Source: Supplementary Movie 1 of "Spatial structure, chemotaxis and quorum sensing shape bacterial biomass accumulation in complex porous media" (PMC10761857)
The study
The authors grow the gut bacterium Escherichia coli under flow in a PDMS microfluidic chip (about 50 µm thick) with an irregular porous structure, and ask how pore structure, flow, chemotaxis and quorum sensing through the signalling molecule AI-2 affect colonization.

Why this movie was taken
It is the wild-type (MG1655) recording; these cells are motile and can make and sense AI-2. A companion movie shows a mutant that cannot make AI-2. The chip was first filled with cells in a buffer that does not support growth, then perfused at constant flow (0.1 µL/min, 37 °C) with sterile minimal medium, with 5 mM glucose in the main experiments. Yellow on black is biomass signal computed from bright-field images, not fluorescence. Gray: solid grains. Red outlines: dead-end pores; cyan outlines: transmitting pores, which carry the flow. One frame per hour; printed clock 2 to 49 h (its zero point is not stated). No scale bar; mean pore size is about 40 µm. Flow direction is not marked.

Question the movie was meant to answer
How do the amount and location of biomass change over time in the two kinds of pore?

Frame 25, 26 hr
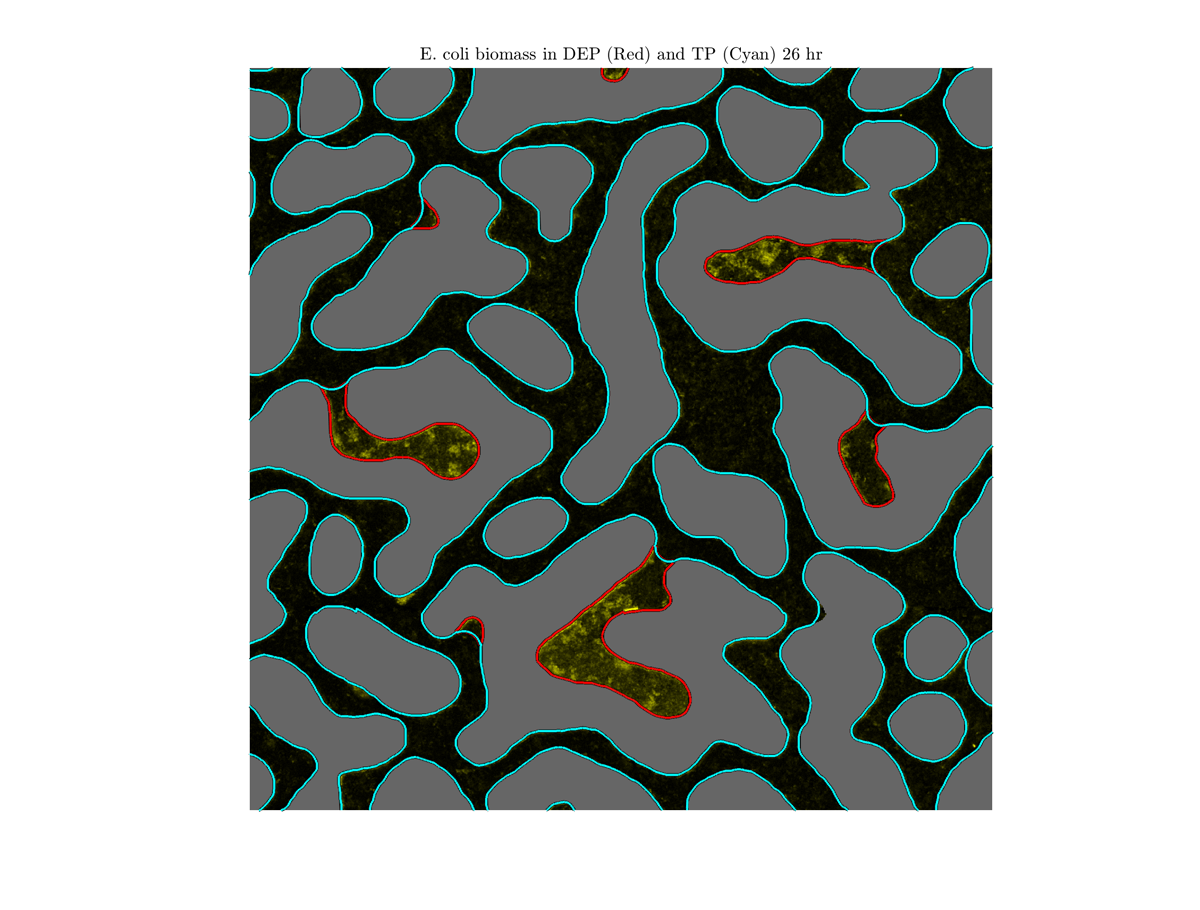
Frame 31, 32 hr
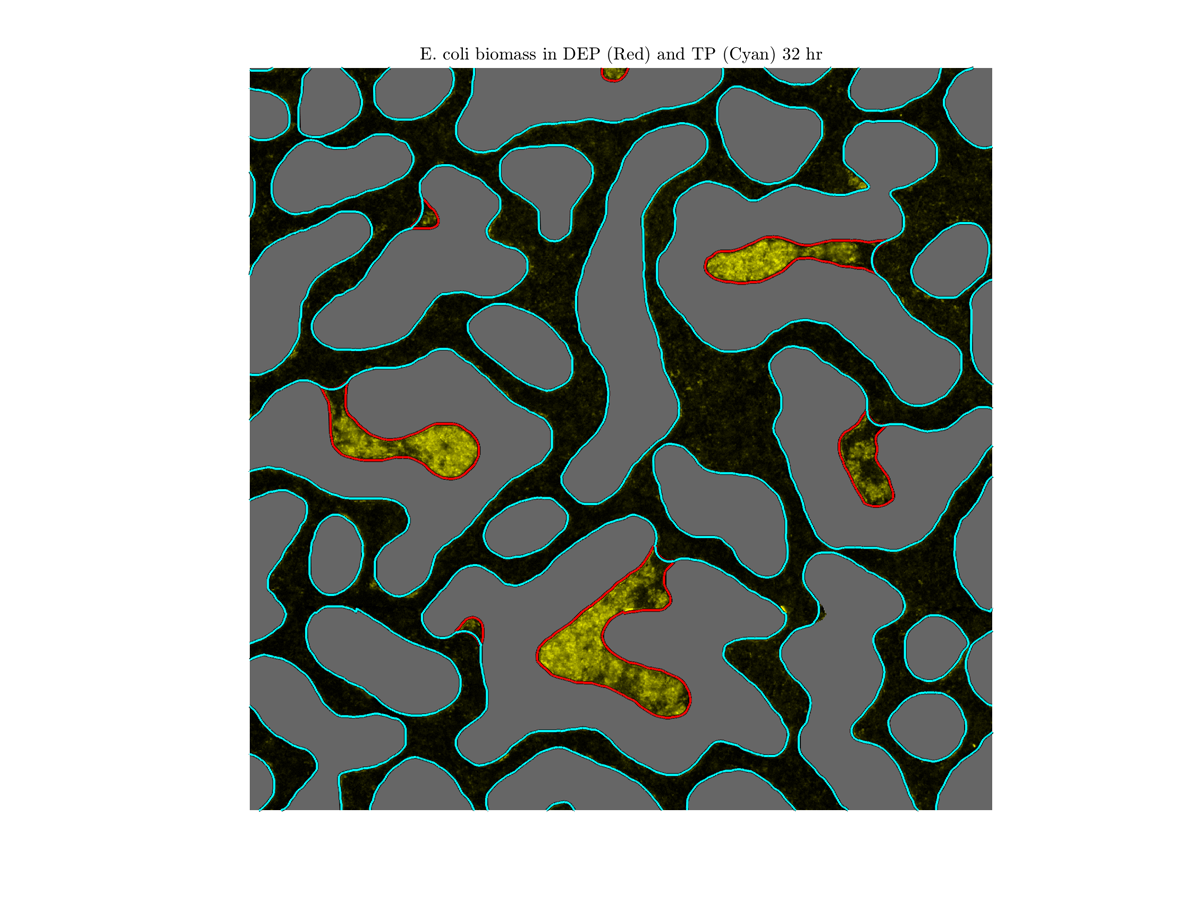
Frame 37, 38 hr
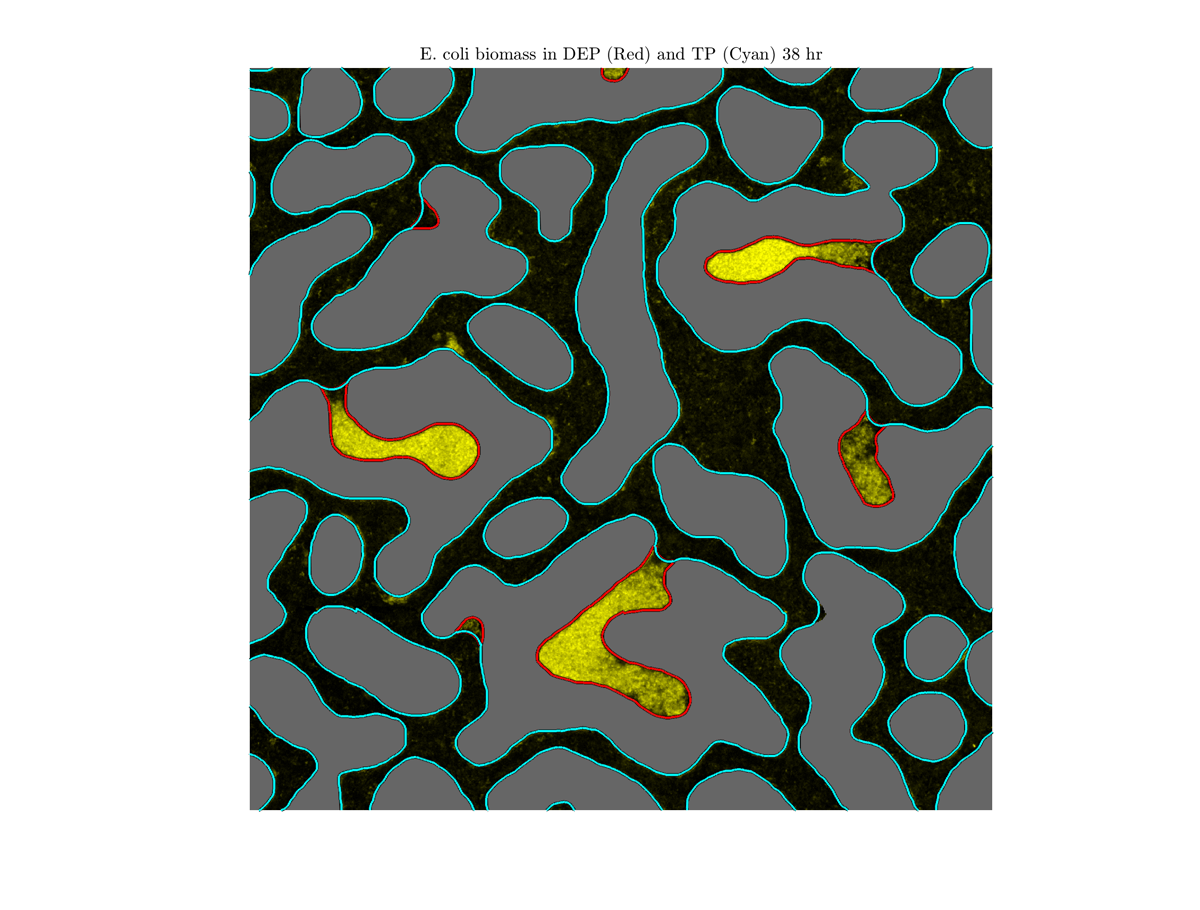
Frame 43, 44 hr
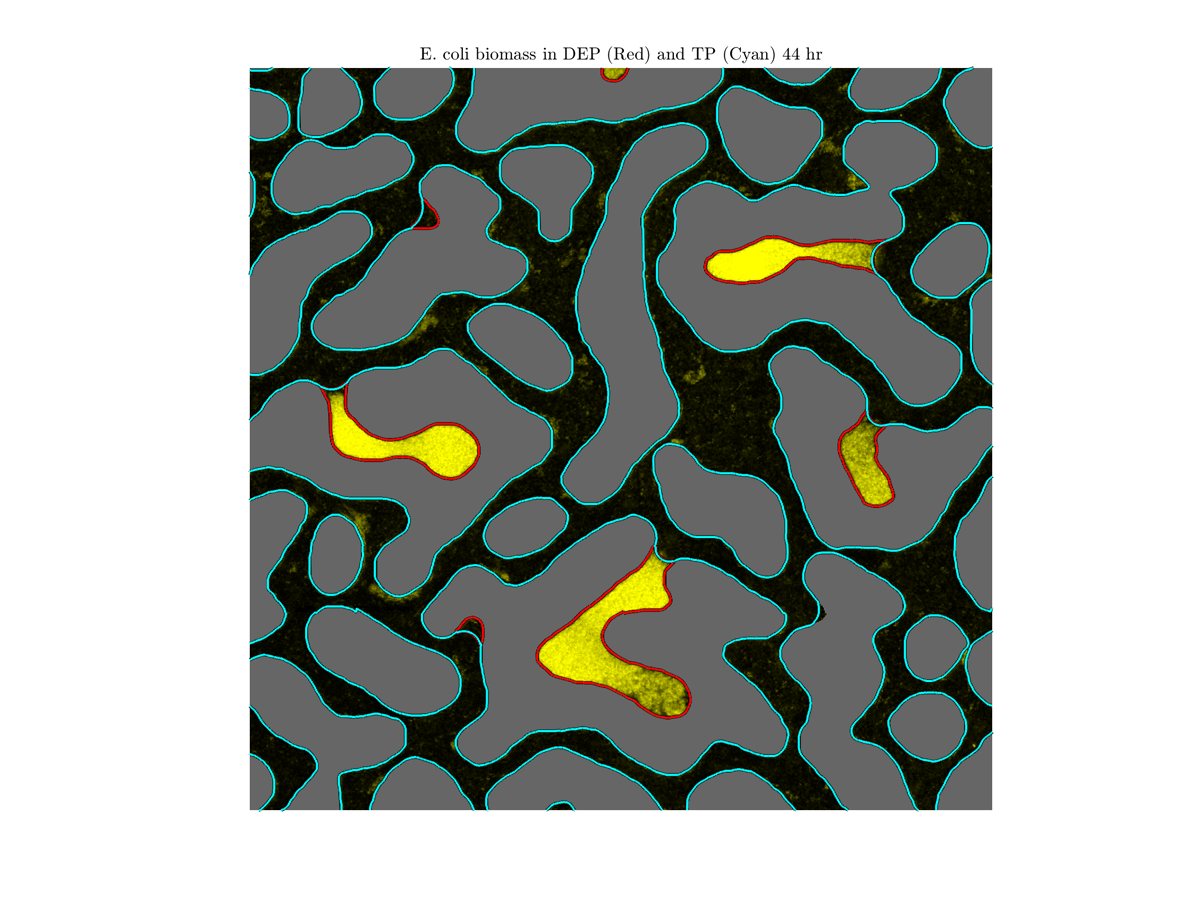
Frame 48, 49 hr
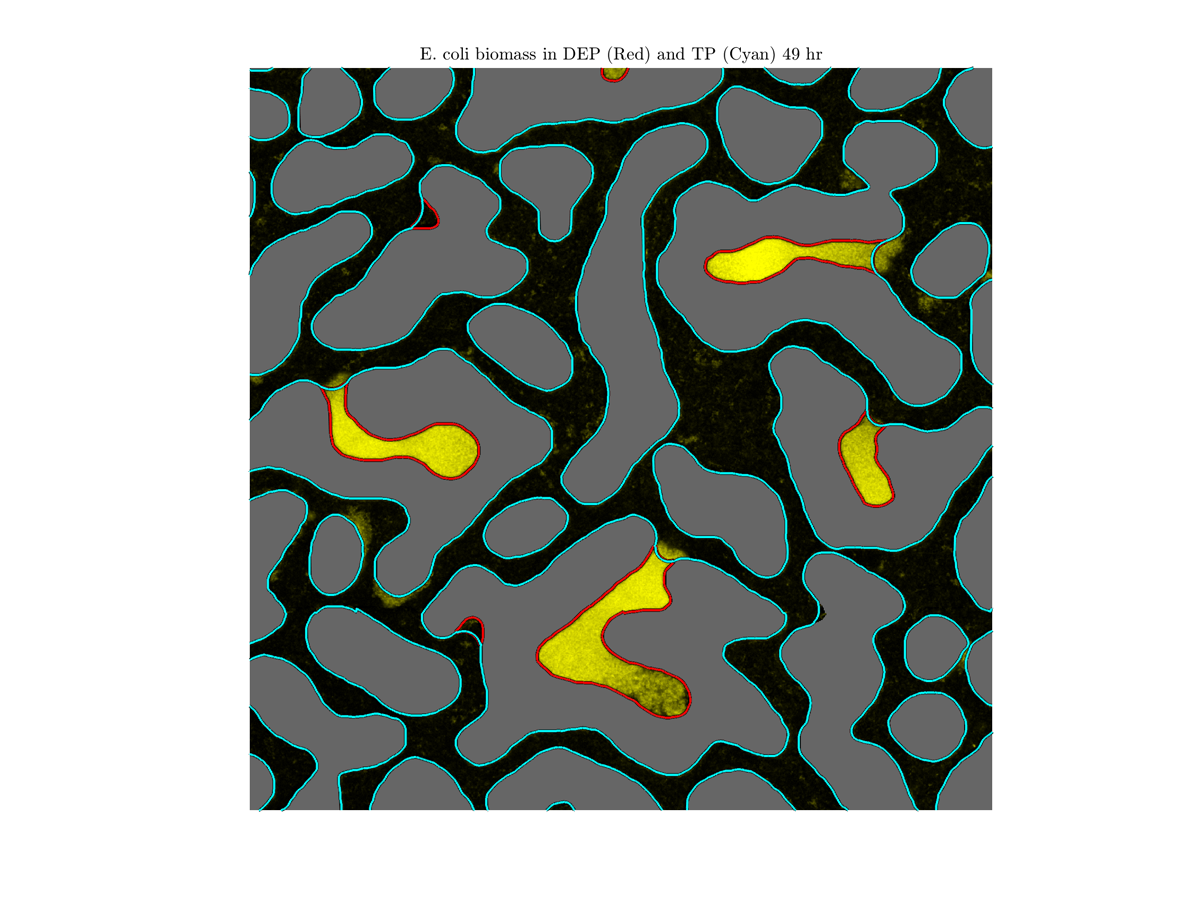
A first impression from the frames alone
A sheltered deep community freezes in place while its neighbours nearer the mouth keep expanding. Seen: the tip matches the bend at about 25 h, then falls behind. It keeps the same fine patchy pattern from about 36 h and gains nothing after about 40 h, while the mouth-side arm brightens strongly and grows a cap. Earlier clumps in this pore rearranged from hour to hour, so the cells have lost both growth and movement. Inference: dense cells nearer the mouth intercept glucose or oxygen, so shelter becomes a starvation trap. Entry into stationary phase, waste, cell death or irreversible sticking are alternatives. The background predicts dead-end enrichment, not an arrested zone inside a dead-end pore.

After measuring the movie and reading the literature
Bacteria lock in place from the pore's end
In one recording, bacteria in the three deeper of four dead-end pores stopped rearranging first at the sealed end and then progressively nearer the opening, and in the deepest pore the sealed end also stopped thickening while biomass nearer the opening kept building up.

What is not tested comes first: nobody has changed glucose or oxygen and watched this tip, the reporter was imaged in other runs, and only one wild-type recording covers these hours. Cause is therefore inferred.

The observation itself is real. In the V-shaped dead-end pore the blind tip keeps up until about 25 h, levels near 145 of 255 at about frame 38-41, then drifts down slightly, while the region by the mouth still gains 9-14 units per hour. From about frame 32 its fine pattern persists from hour to hour (r 0.89, later 0.99) while the bend and mouth arm rearrange. It is not a fixed optical pattern, and noise is too small to account for the bend's low correlations. This halt at low signal is seen in 1 of 4 pores.

The tip is also the start of something larger. In 3 of 4 pores texture locks deepest-first and the still zone moves mouthward: V, 202 to 97 px over frames 30-44; left, 157 to 82 px over 35-46; top, weakly because of saturation. The short fourth pore never locks. The order holds at thresholds 0.5-0.8, apart from one mouth bin in the left pore. In the V, locking comes first and the tip then gains roughly a third before stopping, so movement and growth are not lost together.

Glucose running out from the blind end is the best explanation, at about even odds. In its favour, the paper's lsrR reporter lights up the same lower arm, bend and bulb and spreads mouthward. Against it, tenfold more glucose speeds dead-end filling but leaves a similar ceiling, followed by a slight dip (Fig. S3); that average does not show the tip. Oxygen is lowest in the mouth-side arm, not the tip. Crowding, adhesion and waste remain possible. The mutant without AI-2 also freezes, early and mouth-first in the V, so stillness alone neither shows starvation nor needs AI-2.

The paper describes deep resource limitation and a sessile switch, but its biomass plots are pore averages, and I found no mention of a halted tip or locking front, although Figs 4a and 5a show the dim tip. Starved interiors under growing edges and density-driven arrest are known in E. coli. This is a new case of a known kind, resting on one recording. The reporter and bright field in one run, plus a late glucose pulse, would decide it.

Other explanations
1. Crowding or glass-like packing (0.17). For: dense motile E. coli vitrify (PMC11238424, opened); Fig. S3 shows a ceiling little changed by 10x glucose. Against: tip locks at signal about 105 while the bend at about 180-196 still rearranges. Not excluded: the signal is attenuation through about 50 um, not local packing.
2. Adhesion or sessile switch without starvation (0.17). For: locking precedes the halt; the luxS mutant, lacking AI-2, also freezes, so AI-2 is not needed for freezing. Against: it does not by itself explain deep-first order or the halt.
3. Waste, acid or death in the tip (0.12). For: slight late decline; late dip at 50 mM glucose (Fig. S3). Against: no direct evidence; not tested.
4. Optical, background or display artefact (0.04). Against: no early pattern, no tip saturation, noise too small; dim tip also visible in Figs 4a (50 h) and 5a (60 h), though these may be the same recording and are not counted as replication.

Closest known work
Nearest opened: PMC10761857 (source): same chip, glucose-depletion and reporter front from the bottom of the pores; no loss of rearrangement or local halt described. 
PMC12106844 (opened, passages): E. coli colony interiors starve and stop growing while the edge expands; non-motile cells on agar, no flow-fed pore. 
PMC11238424 (opened, passages): motile E. coli become glassy as density rises under uniform feeding; set by density, not depth. 
PMC5056481 and PMC13059767 (abstracts only, not opened): AI-2 autoaggregation; flow and nutrient gradients in other species.
Left as new: the depth-ordered locking in 3 of 4 WT pores (1 weak), its lead over the growth halt in the V, and the halted tip in 1 of 4.

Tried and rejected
Fixed background pattern: rejected. Choice of threshold: order unchanged at 0.5-0.8, except the left mouth bin at 0.5-0.6. Noise as cause of low r: rejected for the V bend, not for low-contrast or saturated bins. Density threshold alone: disfavoured on attenuation signal only. Oxygen as immediate cause: disfavoured by Fig. 5f. AI-2 as necessary for freezing: rejected by the luxS movie. Sample drift: not tested, since the outlines are drawn. A check returned no output and was replaced by a check. Micrometre speed dropped: published scale bars give inconsistent pixel sizes.

